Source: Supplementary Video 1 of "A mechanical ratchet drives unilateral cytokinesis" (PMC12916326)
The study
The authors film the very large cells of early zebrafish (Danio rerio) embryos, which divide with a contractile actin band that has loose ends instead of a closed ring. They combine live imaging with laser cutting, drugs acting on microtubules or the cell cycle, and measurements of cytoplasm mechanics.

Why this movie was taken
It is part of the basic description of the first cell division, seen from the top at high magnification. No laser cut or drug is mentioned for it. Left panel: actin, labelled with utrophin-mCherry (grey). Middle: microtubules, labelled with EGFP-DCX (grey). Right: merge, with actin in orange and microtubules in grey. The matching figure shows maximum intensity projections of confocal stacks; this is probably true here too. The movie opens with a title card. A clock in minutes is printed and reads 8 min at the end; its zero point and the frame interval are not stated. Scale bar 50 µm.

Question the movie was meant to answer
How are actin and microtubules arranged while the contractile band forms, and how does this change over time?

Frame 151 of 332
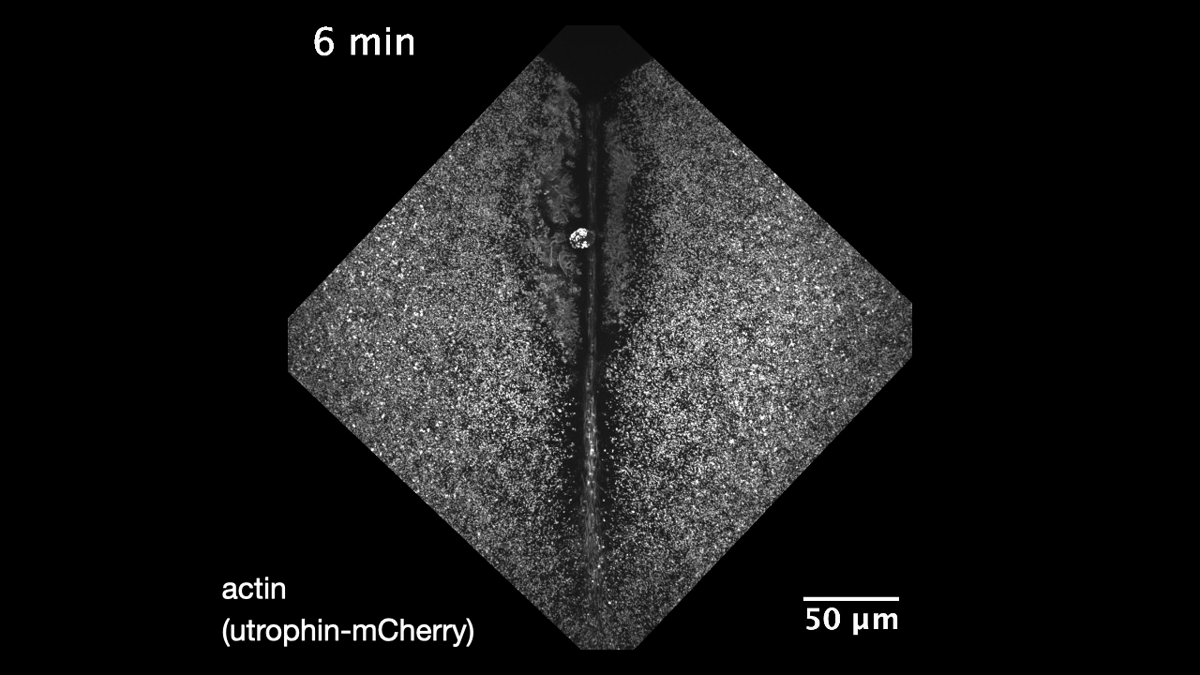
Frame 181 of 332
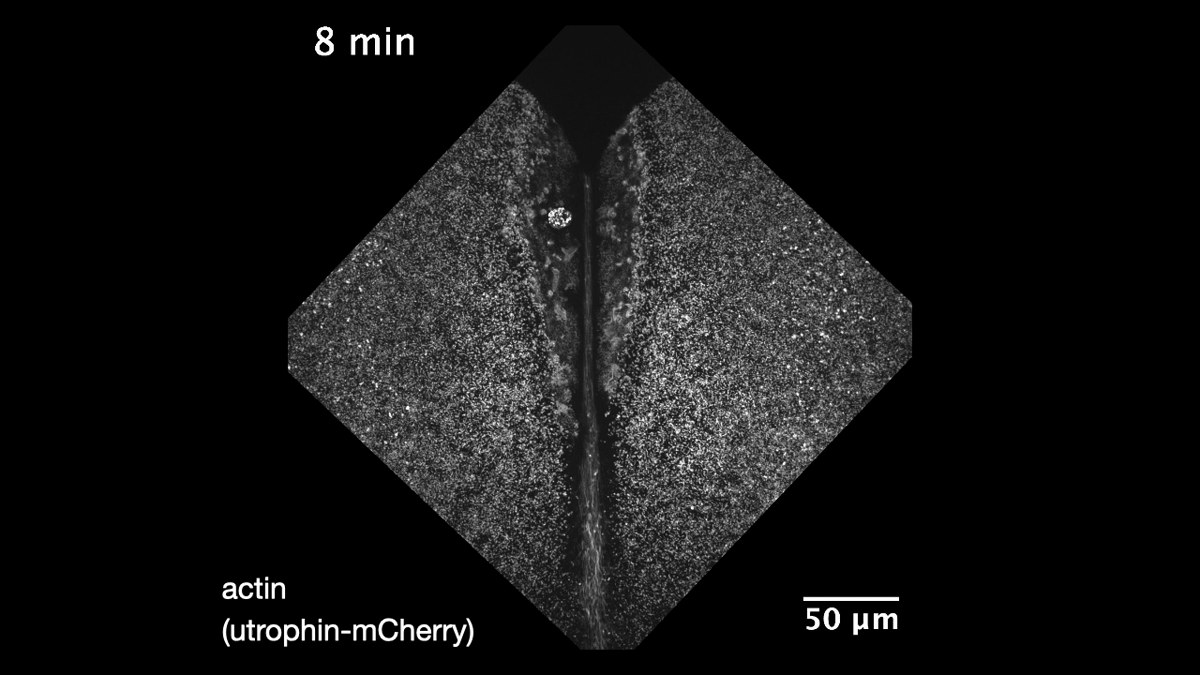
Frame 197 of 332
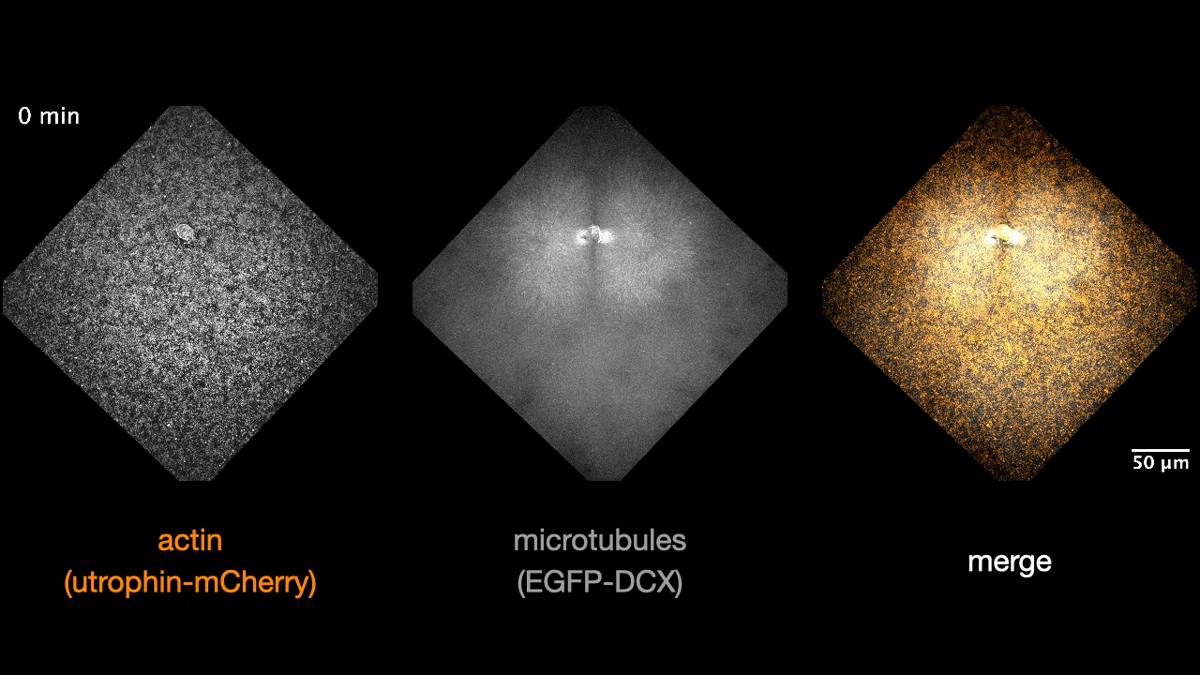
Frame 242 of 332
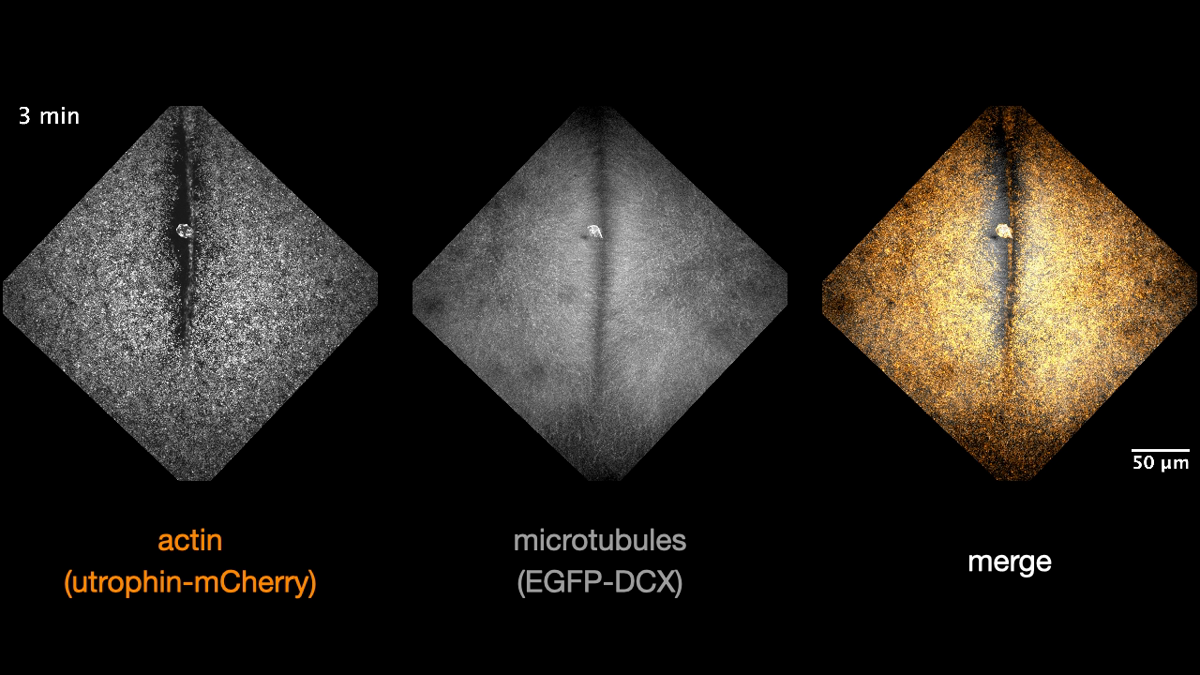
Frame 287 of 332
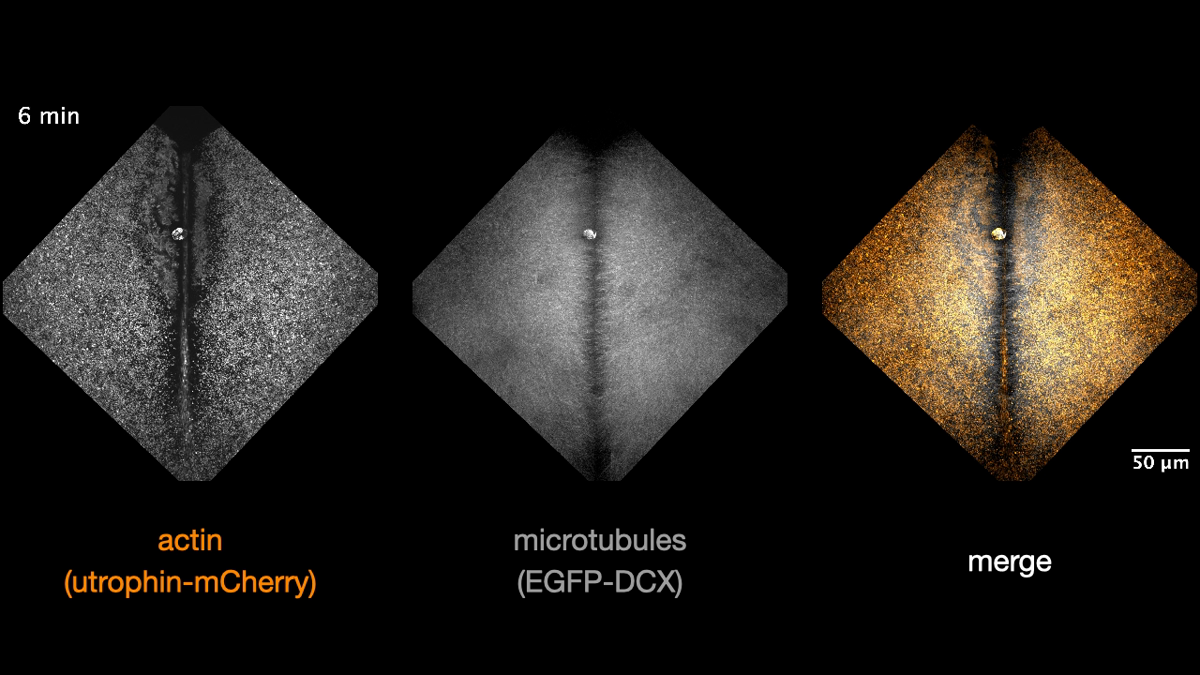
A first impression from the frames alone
The aster boundary runs ahead of the growing actin tip. Seen: at 0 min the DCX arrays already meet at a DCX-poor line while utrophin shows only speckle. At 1 min only a short faint actin line exists although the DCX line is longer, and at 3 min the DCX line runs about 30–50 µm past the clearly actin-rich band. Known: in other large embryos, aster boundaries can recruit RhoA activators. Inference: each new stretch of boundary licenses actin assembly after roughly one to two minutes. A shared cell-cycle wave, or a low-contrast actin tip detected late, could give the same order.

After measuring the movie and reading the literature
Microtubule boundary appears before the actin band
In all four zebrafish embryos measured here, the seam where the two microtubule asters meet lengthens first and the contractile actin band follows along it, tens of micrometres and mostly about one to four minutes behind; one drug-treated embryo had the seam but no band, and what causes the delay was not tested.

Said first: the causal part was not tested. No movie images RhoA or the chromosomal passenger complex, none removes microtubules just ahead of the tip, and the one sufficiency test went against the simple claim. In the embryo given 0.07 ug/ml taxol a clear seam between the asters persists for about ten minutes with no actin line above background (Supplementary Fig. 3b).

What is seen is an order. The two asters of the first division meet along a microtubule-poor seam, and the actin band later occupies that seam. The seam was ahead in 4 of 4 embryos with both tips measurable: the main movie, S5 (droplet), S6 (cycloheximide) and S7 (low taxol). Only the first has neither drug nor obstacle.

In the main movie the frames hold five independent images. The seam leads the actin-poor zone by 18-25 um at 1 min, 16-35 um at 3 min and 24-39 um at 4 min; at 2 min the sign depends on threshold. An injected seam-sized dip would be seen in actin at 2-3 min, so poor contrast is not the whole story. But weak clearing lies beyond the obvious tip at 3 min, making the reader's 30-50 um an upper range, and speckle blocks the test beyond 60 um at 0-1 min.

S5, sampled about every 15 s, gives lags of 1.25-4 min on one arm and 2.25-3.75 min at two clean sites on the other; S6 gives 2-3.75 min far out. In low taxol the seam half-length is about twice that of actin at first. The lags vary and mostly exceed the proposed one to two minutes.

Is the delay local? In S5 at the lowest threshold, the arm whose seam forms a minute later clears actin about a minute later. That is one embryo, it weakens or reverses at higher thresholds, and it fails at 120 um. A wave from the centre, band self-extension, or asters meeting below the cortex first remain possible. A side view shows the seam near the surface early at the centre, but not at the tip.

The source paper says the band forms where asters meet and grows along the overlap zone, and Fig. 1a and Supplementary Figs 1c and 3a show the order. I found no lag measurement. Zebrafish Aurora B and Birc5b mutants already tie the boundary to furrow actin.

Verdict: a real, expected sequence; only an approximate, variable lag is added.

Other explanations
1) Depth: projections may show the asters meeting below the cortex first, so the lag includes time to reach the cortex. Supplementary Fig. 1a (single plane, side view) shows the seam already reaching near the surface at the centre at 5 min without a furrow, which weakens this at the centre, but says nothing about the tip. About 0.35 as a contributor.
2) Actin tip detected late: a DCX-sized dip would be seen at 2-3 min and own-half-maximum timing still gives 2.25-4 min in S5, so not the whole effect; it does inflate the 3 min gap, and is untestable beyond 60 um at 0-1 min. About 0.1 as sole cause.
3) Cell-cycle wave from the centre driving both: cycloheximide keeps the order (1 embryo), but a mitotic-exit wave would precede that arrest. Not excluded; about 0.25.
4) Band tip grows by its own spread along a preset track: fits variable lag and catching up. About 0.3, compatible with the seam as positional cue.
5) Channel timing or display artefact: excluded in the main movie, where channels change together; a one-frame panel offset in S7 cannot explain half-lengths that differ about twofold.
Shares overlap because several can act together.

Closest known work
Nearest: the source, PMC12916326 (opened): same order visible in Fig. 1a and Supplementary Figs 1c and 3a, growth along the overlap zone stated. Left as new: only numbers for the lag.
PMC2686166 (opened, passages): zebrafish Aurora B mutant; asters grow but distal microtubule-free zone, FMA and furrow F-actin are missing. Same cue and place; fixed embryos, no tip-to-tip timing.
PMC3630083 (opened, passages): zebrafish Birc5b/CPC; microtubule-free boundary at furrow initiation fails in the mutant; states CPC precedes actomyosin assembly. No live lag.
PMC13640693 (opened, passages; later preprint): Xenopus, egg extract and medaka; Aurora B/CPC at the aster boundary, deep F-actin cleared there before the furrow. Bulk actin, not band-tip lag.
PMC6398982 (abstract only): microtubule plus ends activate RhoA in Drosophila cells.

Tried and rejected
Bright-actin tip tracking: speckle and band splitting made it jump. S5 upper-left arm at 100, 140 and 160 um: dark static patches mimic the DCX seam from time zero; 120 um is partly affected and is reported as adverse. S6 null percentiles were inflated by tissue edges, so absolute thresholds were used; S6 actin tracks after about 5 min were dropped because ingression breaks them up. S7 low taxol after frame 89: DCX tips reach the measurement limit, so a shrinking lead there is not interpreted. The 99.5% null at 1-2 min in the main movie was too strict for DCX because aster texture raises it.

